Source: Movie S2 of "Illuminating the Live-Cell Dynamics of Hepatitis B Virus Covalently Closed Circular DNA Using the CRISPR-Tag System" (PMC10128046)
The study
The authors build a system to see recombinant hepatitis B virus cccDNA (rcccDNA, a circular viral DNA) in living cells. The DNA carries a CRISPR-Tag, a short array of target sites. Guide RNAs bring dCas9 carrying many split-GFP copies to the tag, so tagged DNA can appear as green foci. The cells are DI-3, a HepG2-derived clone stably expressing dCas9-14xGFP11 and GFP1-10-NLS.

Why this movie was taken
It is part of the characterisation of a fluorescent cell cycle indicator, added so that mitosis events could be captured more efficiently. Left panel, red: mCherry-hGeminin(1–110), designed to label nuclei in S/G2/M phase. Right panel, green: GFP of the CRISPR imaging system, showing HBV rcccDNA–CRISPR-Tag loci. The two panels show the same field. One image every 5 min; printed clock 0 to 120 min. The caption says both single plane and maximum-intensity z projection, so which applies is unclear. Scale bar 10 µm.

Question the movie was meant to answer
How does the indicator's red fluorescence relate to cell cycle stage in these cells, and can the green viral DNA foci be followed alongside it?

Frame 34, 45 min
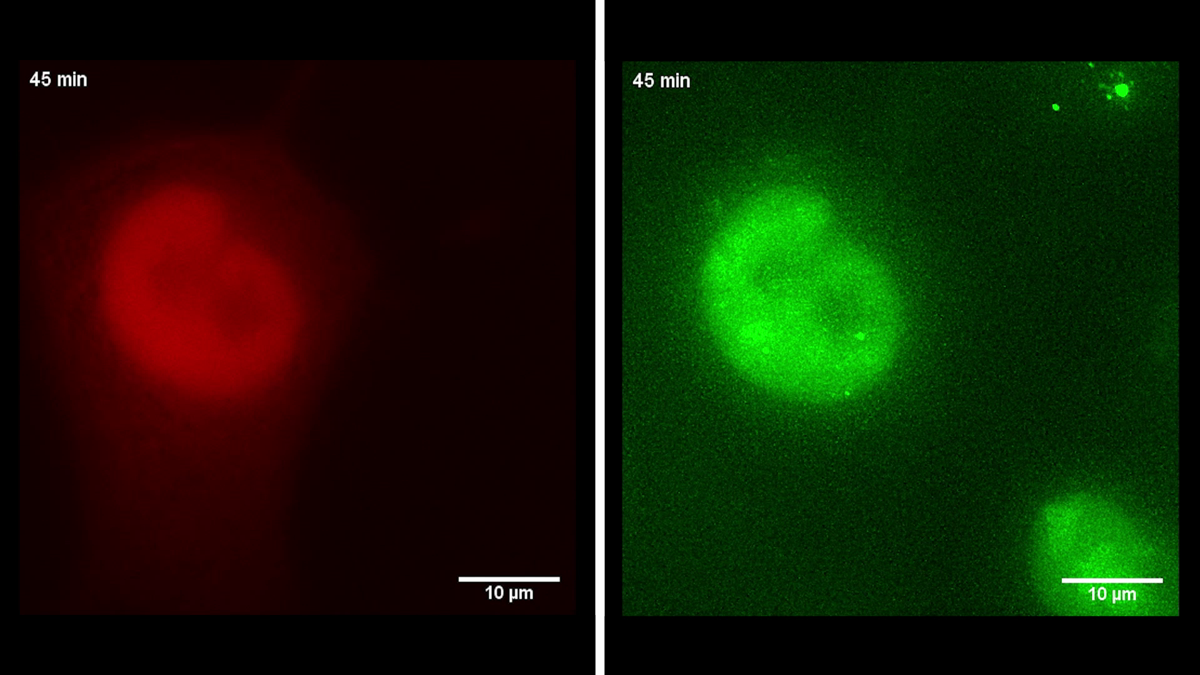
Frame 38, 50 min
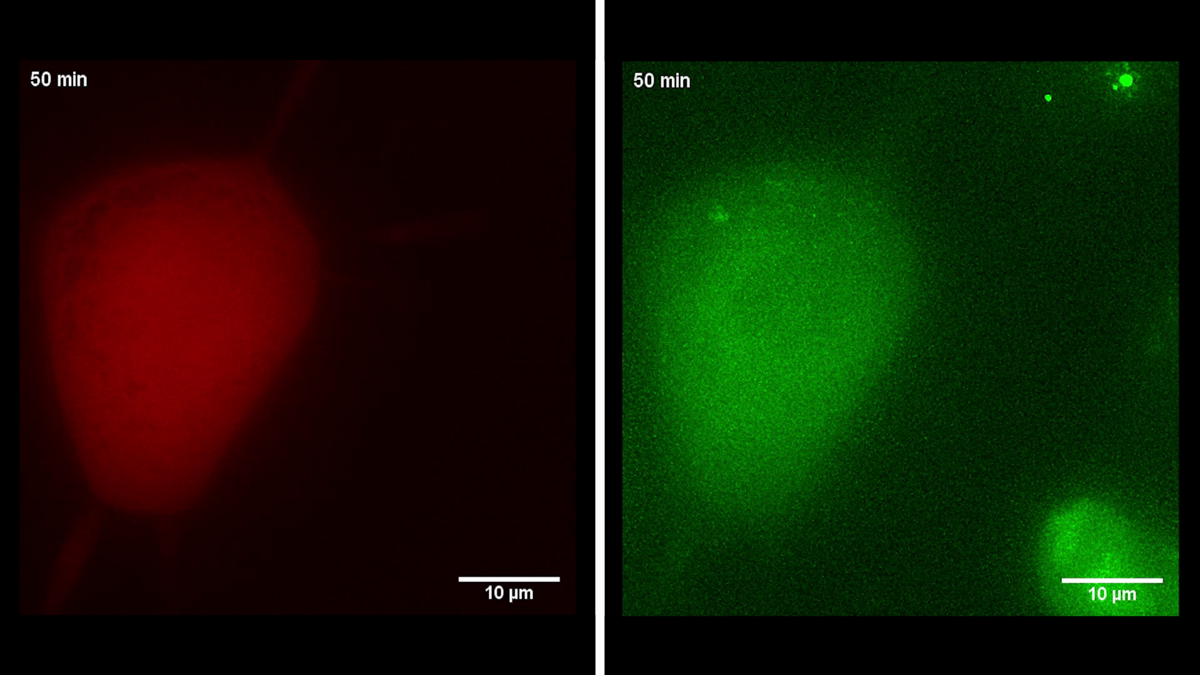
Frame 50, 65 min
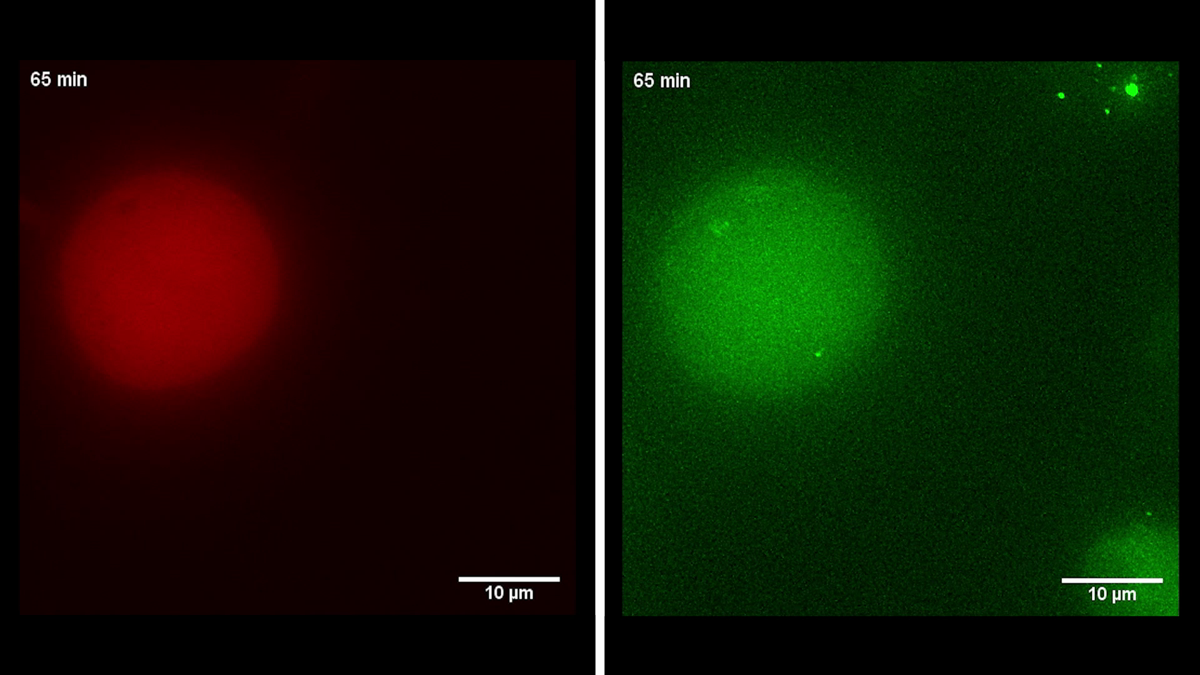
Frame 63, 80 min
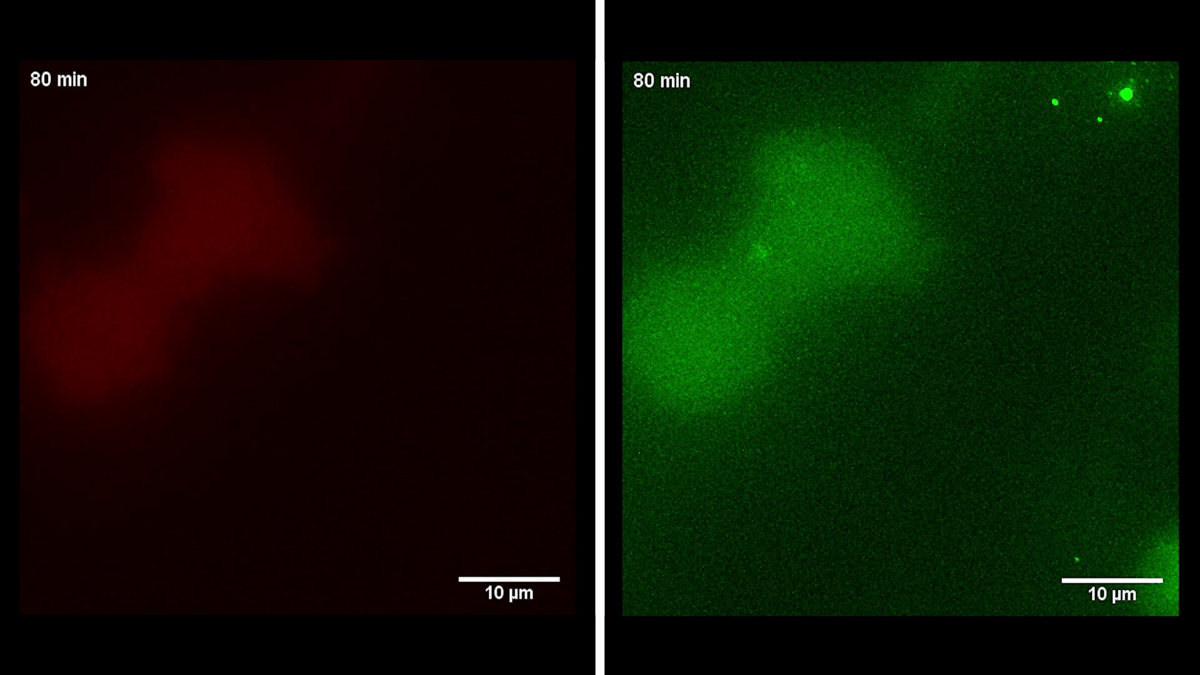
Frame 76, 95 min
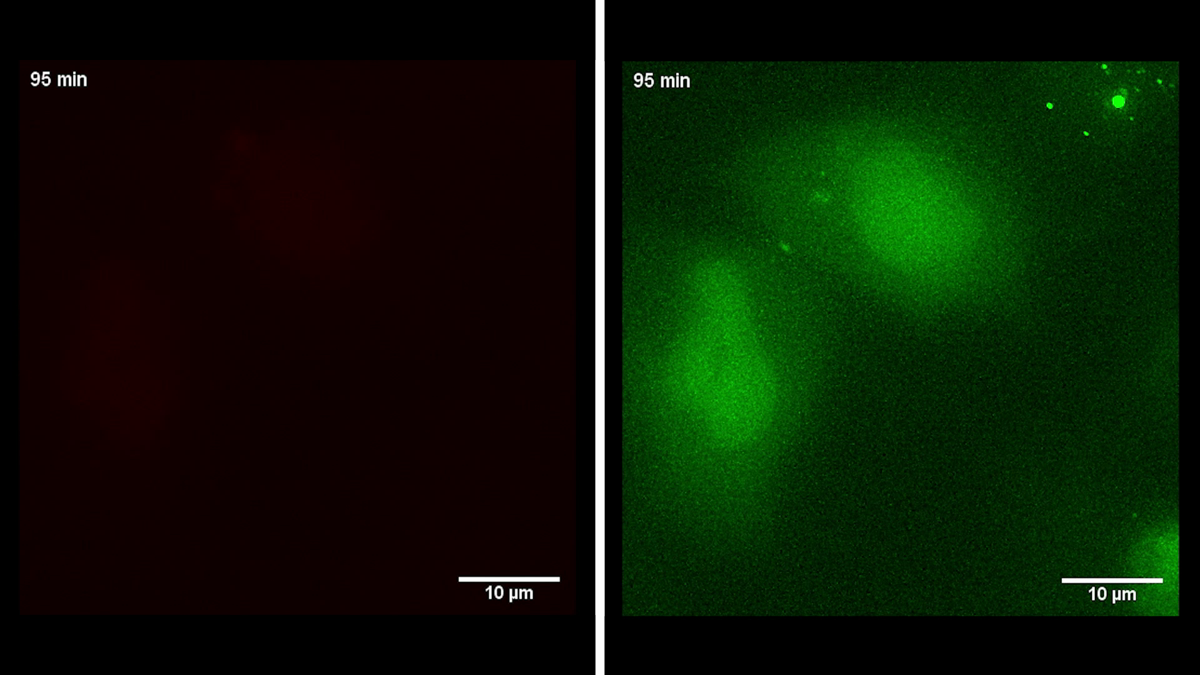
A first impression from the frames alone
Viral DNA foci do not return after mitosis, although the nuclear GFP haze is dimmer than in the mother. Seen: foci are visible through 45 min, none can be followed at 50 min, and none is convincing in either daughter nucleus up to 120 min. The diffuse GFP in the daughter nuclei appears dimmer than in the mother's nucleus at 0-40 min, where foci were still visible. A brighter haze therefore does not easily explain the absence. Inference: the tagged DNA may have been left outside the new nuclei or lost, dCas9 may need longer to rebind, or the foci may be out of focus. One cell division could then remove this episome from a cell. This is one cell, and whether single planes or projections are shown is unclear.

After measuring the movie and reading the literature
Viral DNA spots are lost at cell division
In this one dividing cell the glowing viral DNA spots are not seen again in either new nucleus for at least 25 minutes, while a green spot lies between the daughters; the source paper already reports and counts such loss.

Three tests that would settle permanent loss cannot be run here: DNA FISH on these daughters, full z-stacks of this cell, and a dividing cell without tag or guide RNA. A long follow-up exists only for a non-HBV episome in Movie S1, and it came out partly against permanent loss.

HBV keeps its genome in the nucleus as a small DNA circle, and whether that circle survives cell division matters for cure. The first reader saw the green viral DNA spots disappear as the cell divided and not return in the daughters.

What is seen, in one cell: the mother has about three or four clear foci to 40 min and two at 45 min. Two of two daughter nuclei show none at six of six time points, 95-120 min. The mother's own foci, pasted into those nuclei, were found every time at full brightness and in 64-86% of trials at half. The daughter haze is indeed dimmer, so contrast does not explain the absence.

One part needs correcting. Spots reappear in the rounded cell at 65-75 min, and from 85 min a green spot sits between the daughters and fades by 115-120 min. The gap at 50-60 min is probably focus. Whether the late spot is viral DNA or a midbody is about even: it lacks red signal, but similar spots appear in five of seven panels with untethered episomes.

In Movie S3, a z-projection, the one HBV cell falls from about eight foci to none in its daughter nuclei at 230-440 min, where pasted foci are recovered. Tethered LANA episomes are kept, and MUC4 foci are shown into G1. Against this, the untethered S1 cell lacks steady nuclear foci for about 10 h and then shows foci over one daughter nucleus, marked in Fig 5F. Delayed visibility or late re-entry is therefore possible, and 25 min of absence is not proof of loss.

The best explanation is that untethered episomes are released at nuclear envelope breakdown and mostly fail to enter the new nuclei (about 0.7 for this cell; mechanism untested). Substantial loss is the paper's own result: 53 HBV divisions, median residual ratio zero at 1-5 copies, about 80% lost per division. Fig S3C prints this cell and Fig S5 draws the conclusion. The nearest other work opened, on transfected plasmids, shows both inclusion at telophase and cytoplasmic retention. Nothing in the main finding is new; the fate of the lost foci is a small open lead. Low interest.

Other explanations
1. Out of focus, about 0.15 alone; very likely contributes at 50-60 min. FOR: single-plane caption; spots vanish at 50-60 min and return at 65 min; the authors say loci leave the z range in mitosis. AGAINST: 2 of 2 daughters empty at 6 time points; the S3 projection shows the same.
2. DNA is in the nuclei but not yet labelled or not accessible to dCas9, about 0.12. FOR: late reappearance in S1; the authors see only dCas9-accessible molecules. AGAINST: foci stay labelled during mitosis; MUC4 foci in G1; none in S3 HBV by 440 min. The S1 foci could also be late re-entry, or lie above or below the nucleus.
3. Bleaching or poor contrast, about 0.03. AGAINST: pasted foci recovered.
For the spot between the daughters, tagged DNA versus a midbody or other body: about even. FOR DNA: no red signal, mother-like amplitude (about 60-80 vs 50-124 grey levels). FOR midbody: elongated, at the bridge, and a similar spot appears by eye in 5 of 7 panels with untethered episomes (main, both S1 panels, S3 dX and plasmid; not clear in S3 HBV or DHBV).

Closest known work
PMC10128046 (source, opened): same system, same cell pictured, same loss, counted over 53 HBV divisions. Nothing in the main finding is left as new.
PMC8776997 (passages opened): lacO plasmid puncta in HeLa scatter in mitosis and reach both daughters; some join telophase chromosomes and enter nuclei. Same question, but it shows inclusion, and is not HBV.
PMC10559310 (passages opened): transfected plasmid is held in cytoplasmic exclusomes, in some cases after leaving the nucleus, and partitioned unevenly. Same idea of exclusion; not HBV.
PMC6567113 (search abstract only): hepatocyte proliferation could lose cccDNA.
PMC4932973: not in the open collection, not read.

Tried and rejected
Foci gone for good from 50 min: rejected, since spots return at 65-75 min. Contrast loss: rejected by pasting foci. Granule cluster as viral DNA: rejected, since it is outside the nucleus before mitosis, diffuse and visible in red. My earlier statement that rebinding delay is very unlikely: softened after the late S1 foci. Isolated S1 nuclear maxima of 5.5-7.3 SD (frames 226-296) are single-time and near the cut, not counted. One S3 HBV maximum of 6.8 grey levels at frame 186 is below the cut of 8 and was not counted. S3 DHBV, dX and plasmid panels were viewed but not scored for nuclear foci. Movie S4 not opened: 0.2 s tracking of about 100 s cannot test division.

